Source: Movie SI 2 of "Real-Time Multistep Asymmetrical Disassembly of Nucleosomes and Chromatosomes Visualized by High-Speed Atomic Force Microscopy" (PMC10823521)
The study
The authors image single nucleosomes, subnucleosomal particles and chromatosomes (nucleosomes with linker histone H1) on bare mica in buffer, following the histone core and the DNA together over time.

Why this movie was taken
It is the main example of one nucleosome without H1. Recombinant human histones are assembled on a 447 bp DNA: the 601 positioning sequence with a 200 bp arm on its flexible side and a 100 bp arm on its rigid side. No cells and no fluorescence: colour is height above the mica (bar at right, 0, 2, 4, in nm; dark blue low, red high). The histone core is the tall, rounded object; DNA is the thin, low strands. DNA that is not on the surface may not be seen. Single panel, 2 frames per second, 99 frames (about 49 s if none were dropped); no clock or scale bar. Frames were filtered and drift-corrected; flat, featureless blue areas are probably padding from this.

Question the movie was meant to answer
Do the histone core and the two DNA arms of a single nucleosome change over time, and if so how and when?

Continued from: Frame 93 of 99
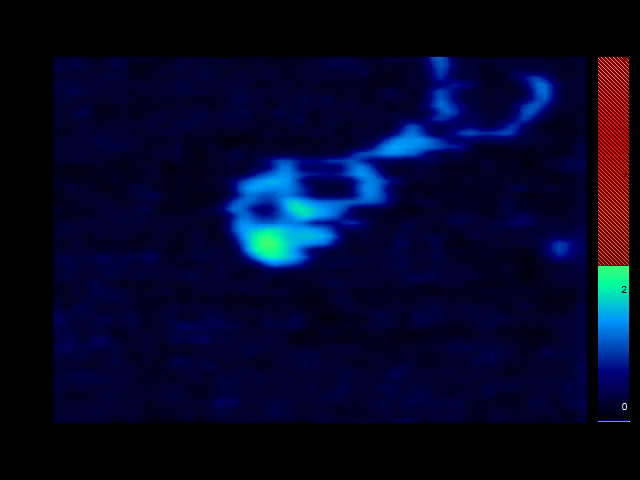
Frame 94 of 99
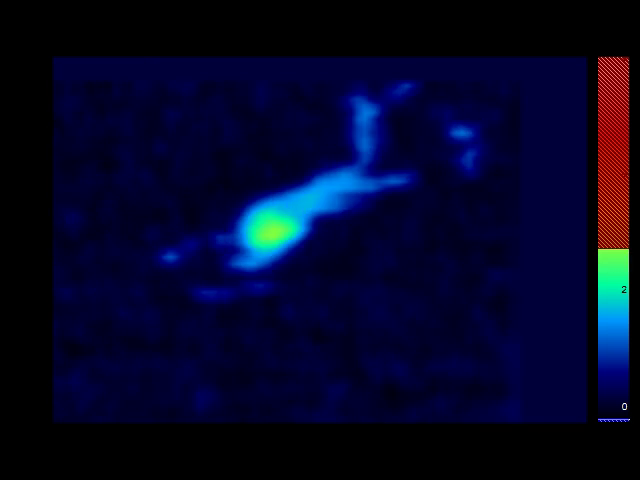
The remaining nucleosome pulls back into one compact core within about 0.5 s, so the two-peaked ring was brief. A single rounded peak, about 2.7 nm high, replaces it with no second peak. This weakens my last note's suggestion that the histones had split into two groups: either they regathered quickly, or one moving core was caught twice.

The open loop also closes. The arms now run from the core to the fork as one thick stem, taller than a single tail, and the core sits only about two-thirds as far from the fork. The two duplexes probably lie side by side or cross, with the missing loop DNA rewrapped, lifted off the mica or swung behind the core. A short spur and faint streaks on the core's far side favour loose DNA there, though drifting material is possible. The core has only regained its earlier 2.6–2.8 nm, not 5 nm, so full rewrapping isn't supported. One tail remains partly traceable; the other breaks into spots.

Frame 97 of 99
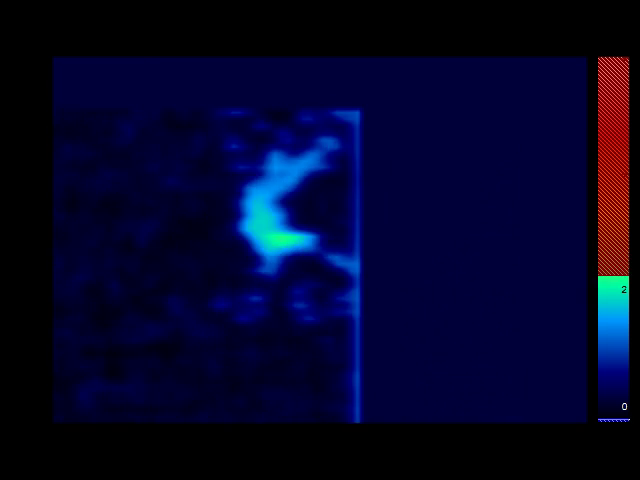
The nucleosome's histone core loses its compact form again, and no rounded peak returns over these three frames. Within about 0.5 s its height falls from 2.7 to about 1.9 nm, and the molecule breaks into offset pieces with streaks, so it was probably moving between scan lines. It then appears as an elongated ridge of about 2.3 nm, and finally as a bent, hooked body of about 2.2 nm. The histones have probably let go of most of the wrap, leaving a small remnant along the DNA. The arms' shared stretch stayed at or below about 1.8 nm while the loop was open, so stacked duplexes alone would probably not reach this height.

A wide, broken ring of low spots now curves behind the former core. This favours loose loop DNA having swung there, and makes the rewrapping I listed last time less likely. A separate spot, about 1.3 nm high, could be freed histones or stray DNA; no departure is seen. In the last frame the field cuts off close beside the molecule, so DNA or histones beyond that edge can't be judged.

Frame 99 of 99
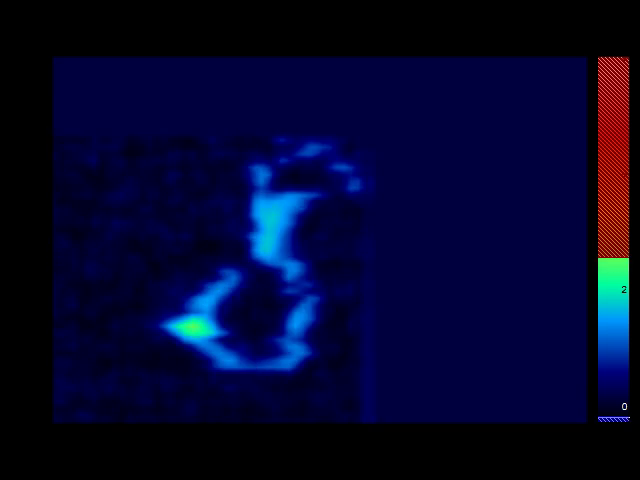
The nucleosome ends as a small, probably histone-containing bead on a wide DNA loop, with most of its wrap apparently undone. Within about 0.5 s a rounded peak of roughly 2.3 nm reappears against the thick stem, which supports a surviving histone remnant. Half a second later the peak, about 2.5 nm, lies well away from the stem, and two DNA strands leave it about 110° apart, so the loop turns a corner at the bead. That path fits a small subnucleosomal particle that holds little DNA, but the visible angle doesn't fix how much is wrapped, and its histones can't be identified. Its height lies within the range of the study's purified tetrasome, about 2.3–2.7 nm.

The scattered spots have become a nearly continuous loop, supporting loose DNA settling back onto mica. A gap remains near the stem, and the loop's flat far edge suggests movement during scanning. The arms' contact and fork persist. Overall, the core lost height in steps, with brief reversals, while the arms opened, touched and loosened on their own timing.

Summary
A nucleosome holds about 147 bp of DNA around a histone octamer through many weak contacts, so DNA can peel away in stages and rebind. This particle began as a core of about 5 nm with two separate, open arms (0 s). At 5 s the core fell to about 3.4 nm and lost about a third of its apparent volume. Apart from one 4.4 nm frame (9.5 s) it stayed at 3.3–3.9 nm, a height close to the study's purified hexasome. At 20 s it narrowed and fell to about 2.9 nm, then 2.5–3.1 nm, close to the purified tetrasome. From about 20.5 s the arms met away from the core, enclosing an open loop that lasted over 20 s while DNA segments gripped and released the mica. At 32.5 s the core's footprint shrank by about a quarter without losing height, and stayed small. From about 43.5 s the core became unstable. It fell to 2.2 nm, was not detected on the DNA for one frame (45 s), returned, and changed shape repeatedly. The movie ends at 49 s with a bead of about 2.5 nm on a wide DNA loop, probably a histone remnant holding little DNA.

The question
Mostly answered for when, partly for how. Both parts change. The core loses height in two lasting steps, at frames 11 and 41, and narrows at frame 66. The heights fit nucleosome to hexasome-like to tetrasome-like particle, but no histone is seen leaving. A third drop, at frames 88–91, reverses at frame 92, and the core then stays unstable until the end. The arms start wide open (frame 1). The lower arm swings at its exit before the first drop (frames 6–9) and more widely after it (frames 15–23), while the upper arm moves less. The arms meet by frame 42 and keep contact to frame 99. Arm and core changes coincide at frame 41, but often do not elsewhere, so they are only loosely coupled. The movie does not show which histones leave or how much DNA unwraps. The lower arm is probably the short, rigid-side one, but cropped tails and broken strands leave this unproven. It is a single particle.

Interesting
1. The arms make lasting contact without H1 (frames 42–99), switching between a short contact and a longer shared stretch. The shared stretch is mostly 1.5–1.8 nm high, well below the core, so two duplexes lying together or crossing, held by mica and cations, are more likely than histones there. I'm confident of the contact, less so of crossing. Varying salt, magnesium and surface, and shortening the arms, would test this.

2. The core is missing from the DNA at frame 91, while a detached spot of about 2.4 nm is present, then a core returns at frame 92 as the spot goes. Histones may detach and rebind, perhaps kept nearby by unseen DNA. Confidence is low, because the spot holds only about a quarter of the earlier core's volume, it appeared while the core was still present, and a missed detection is possible. Faster scanning and differently tagged H2A-H2B and H3-H4 could test it.

3. The final bead sits at a corner of a wide loop, with DNA leaving about 110° apart (frame 99). It may be a tetramer or smaller subparticle that holds little DNA. Its height matches the study's purified tetrasome, so confidence is moderate for a subparticle and low for its exact histones and wrap. Contour-length measurements on purified tetrasomes and hexasomes with the same DNA would help.

